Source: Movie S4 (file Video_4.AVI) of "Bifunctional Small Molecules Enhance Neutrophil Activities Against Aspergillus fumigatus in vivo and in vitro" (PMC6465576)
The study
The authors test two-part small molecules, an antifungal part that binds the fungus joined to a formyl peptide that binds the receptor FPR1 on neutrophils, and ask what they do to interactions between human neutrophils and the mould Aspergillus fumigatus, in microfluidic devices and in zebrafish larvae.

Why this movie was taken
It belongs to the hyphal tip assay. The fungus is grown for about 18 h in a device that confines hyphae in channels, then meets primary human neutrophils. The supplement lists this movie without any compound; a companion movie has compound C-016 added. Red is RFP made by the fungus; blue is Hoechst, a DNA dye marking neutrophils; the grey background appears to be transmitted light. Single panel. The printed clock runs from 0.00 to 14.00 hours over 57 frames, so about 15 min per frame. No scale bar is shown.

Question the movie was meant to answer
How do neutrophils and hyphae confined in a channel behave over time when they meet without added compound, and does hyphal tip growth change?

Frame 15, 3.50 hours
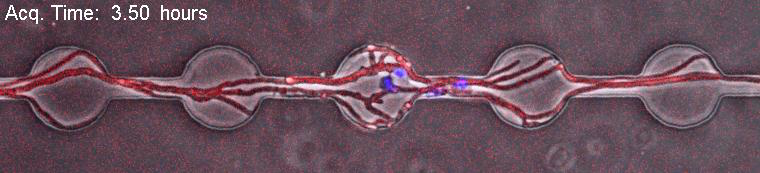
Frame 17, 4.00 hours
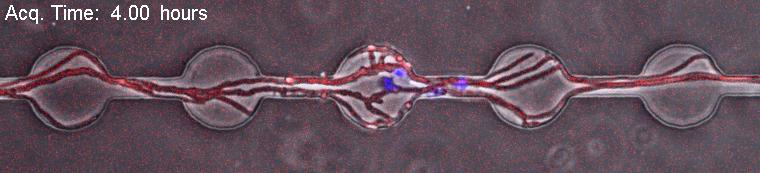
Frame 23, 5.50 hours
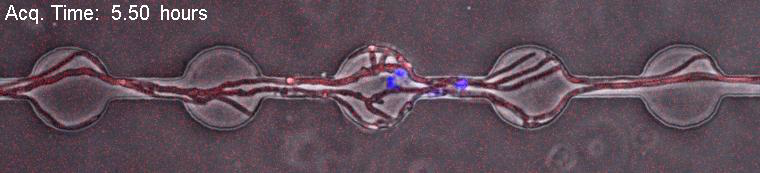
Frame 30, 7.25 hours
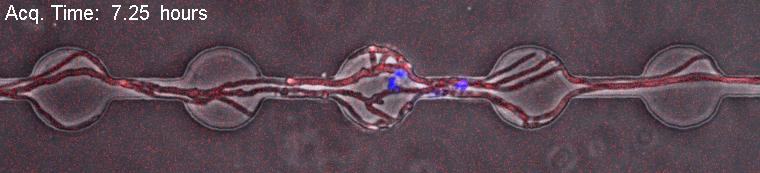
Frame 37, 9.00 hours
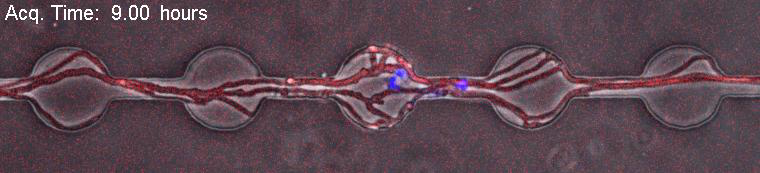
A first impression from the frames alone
Growth of every visible hyphal apex stops within about an hour, stays off for about four hours, then restarts in several chambers. Seen: hyphae extend quickly until about 3.25-3.5 h and slow sharply by 4.00 h. No tip in view extends from about 4.25 to 8.25 h. Growth resumes from 8.75-9.00 h at an old tip and as new buds in separate chambers. The branch in the fourth chamber had open space ahead while arrested, so a wall does not explain it. Established: apical growth needs continuous secretion, turgor and energy, so a shared loss of any of these can arrest many tips reversibly. Inference: a colony-wide or channel-wide brake acted. Candidates are temperature, oxygen, nutrients, a diffusible neutrophil product, or a physiological response relayed along the mycelium. The recovery without visible removal of neutrophils is the unexplained part.

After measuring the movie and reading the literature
Fungal threads pause for hours, then restart together
In one movie of mould filaments meeting four human immune cells in a narrow channel, all growth visible in the field slowed and stopped within about an hour, stayed off for more than four hours, and restarted at several separate places within about an hour; the cause was not tested and could be the instrument, the supply of oxygen or food, the immune cells, or the fungus itself.

The test that would settle the cause, neutrophil-free channels on the same stage at the same time, cannot be run on these files. What follows is one channel in one movie.

The pause itself is real. After contrast normalisation, compact new hyphal patches of at least 80 px appeared in 8 of 10 chamber and neck regions between 2.25 and 3.25 h, in 0 of 10 between 4.25 and 8.25 h, and in 7 of 10 between 8.75 and 10.25 h. The same measure sees growth on both sides, so the quiet stretch is not a blind spot. Frames are not repeated and drift is slow.

The stop was graded. The youngest chamber 4 branch advanced about 12, 10, 5 and 1.5 px per frame, then held for 18 frames to 8.50 h. Growth returned there at 8.75 h, in the next neck at 9.00 h, in chamber 3 at 9.25 h, and in chamber 2 and the chamber 1 exit by 9.75 h, more slowly than before.

Several measurements narrow the first reading. The leading tips left view at about 3.25 h, still fast, so 'colony-wide' is unproven. Tips in chambers 1 and 2 had reached walls or other hyphae; only one tip was watched stopping off the wall, about 8 px short. Chambers 1 and 5 started no tip of their own by 10.25 h. Raw counts suggested change in chambers 3-5 during the pause, but it was shading. Pixel activity crept up from about 6.75 h, before any tip moved, along with background. Neutrophils were not an undiminished presence: none of the four moved after about 3.75 h and one nucleus faded.

I favour, at 50%, a shared reversible limit such as temperature, medium, oxygen or nutrients. Quiet regions without neutrophils and clustered restart fit this, but no jump in drift marks the stop and nothing logs temperature; the mechanism is untested. Growth redirected to unseen leaders (22%) and a diffusible neutrophil product (17%) remain open. Red brightness dipped too, but so did a debris-like spot, so I do not use it.

Video_5, the only other channel movie, shows hyphae stopped in a swarm and never restarting. The source paper plots one mean velocity per condition and shows only stills; I found no pause described. The same group showed local slowing by neutrophils and extra branching after a 6 h cold pause. What remains new is the extent and length of this stop, in a single uncontrolled case.

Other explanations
(a) Fungal allocation, about 22 percent: the leaders left view at about 3.25 h as interior growth stopped, and growth may have continued outside. FOR: the coincidence. AGAINST: interior tips and leader grew together before. Trunk texture change is low in the pause but equally low at 0-1.5 h, so it does not discriminate. Untested: leaders are out of frame.
(b) Diffusible neutrophil product, about 17 percent. FOR: stop follows contact by 2-3 h; iron-binding neutrophil proteins restrict this fungus (PMC3708856, abstract). No nucleus centroid moves more than about 2 px after 3.75 h and one of four nuclei shrinks from about 180 to 50 px by 8.5 h, so the cells may have been dying and a product could decay; death itself was not stained. AGAINST: four cells only; chamber 1, about 300 px away, is equally quiet; hyphae beside the cells grew from 1 to 3.25 h. Untested: no neutrophil-free channel or conditioned medium.
(c) Independent wall blocking, about 8 percent. FOR: chamber 1 and 2 tips had reached walls or hyphae and the chamber 4 tip was about 8 px from one. AGAINST: no new branch in 0 of 10 regions for 4 h, then clustered restart.
(d) Frozen frames, focus or registration error, about 3 percent. AGAINST: frames differ, and the same measure finds growth in 8 of 10 regions before and 7 of 10 after.

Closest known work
Nearest, opened in passages: PMC5261818, same group, similar channel devices and fungus. SAME: neutrophils transiently slow the leading tip, stalling is followed by branching, and hyphae held 6 h at 4 C resume at 37 C with 3-fold more branching. DIFFERENT: neutrophil effect there is local (most branches within 20-30 um and 5-25 min of contact), scales with neutrophil number, and at least one hypha almost always keeps growing. LEFT AS NEW: a stop of more than 4 h across all visible regions, including those without neutrophils, with unprompted restart. In the present movie a hypha outside the frame may also have kept growing, which would shrink that difference.
Abstracts only, not opened: PMC12884456 (AmBisome arrests hyphae within 15 min in microfluidics; drug, no neutrophils); PMC3708856 (neutrophil iron-binding proteins restrict growth; no live pause and restart); PMC5519613 (A. niger apical compartments often grow after the second is cut; no spontaneous pause); PMC10522335 (synchronised oscillatory growth before fusion; not a multi-hour stop).

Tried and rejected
Ridge-area growth curve: dominated by texture. First kymographs saturated, redone. Raw dark-pixel counts gave apparent change in chambers 3-5 in the pause; replaced by a contrast-normalised patch count. Red dip as a metabolic sign: rejected, a debris-like spot dips too. Device stretch as a thermometer: no change, probably insensitive, and matching fails when hyphae enter the windows. Internal texture as a streaming measure: not discriminating. Video_5 as a same-clock stage control: its neutrophils keep moving to about 10 h, but nothing shows it was the same run. My first count of 'four chambers restarting' was narrowed: chambers 2, 3, 4 and necks 1-2, 2-3, 4-5.

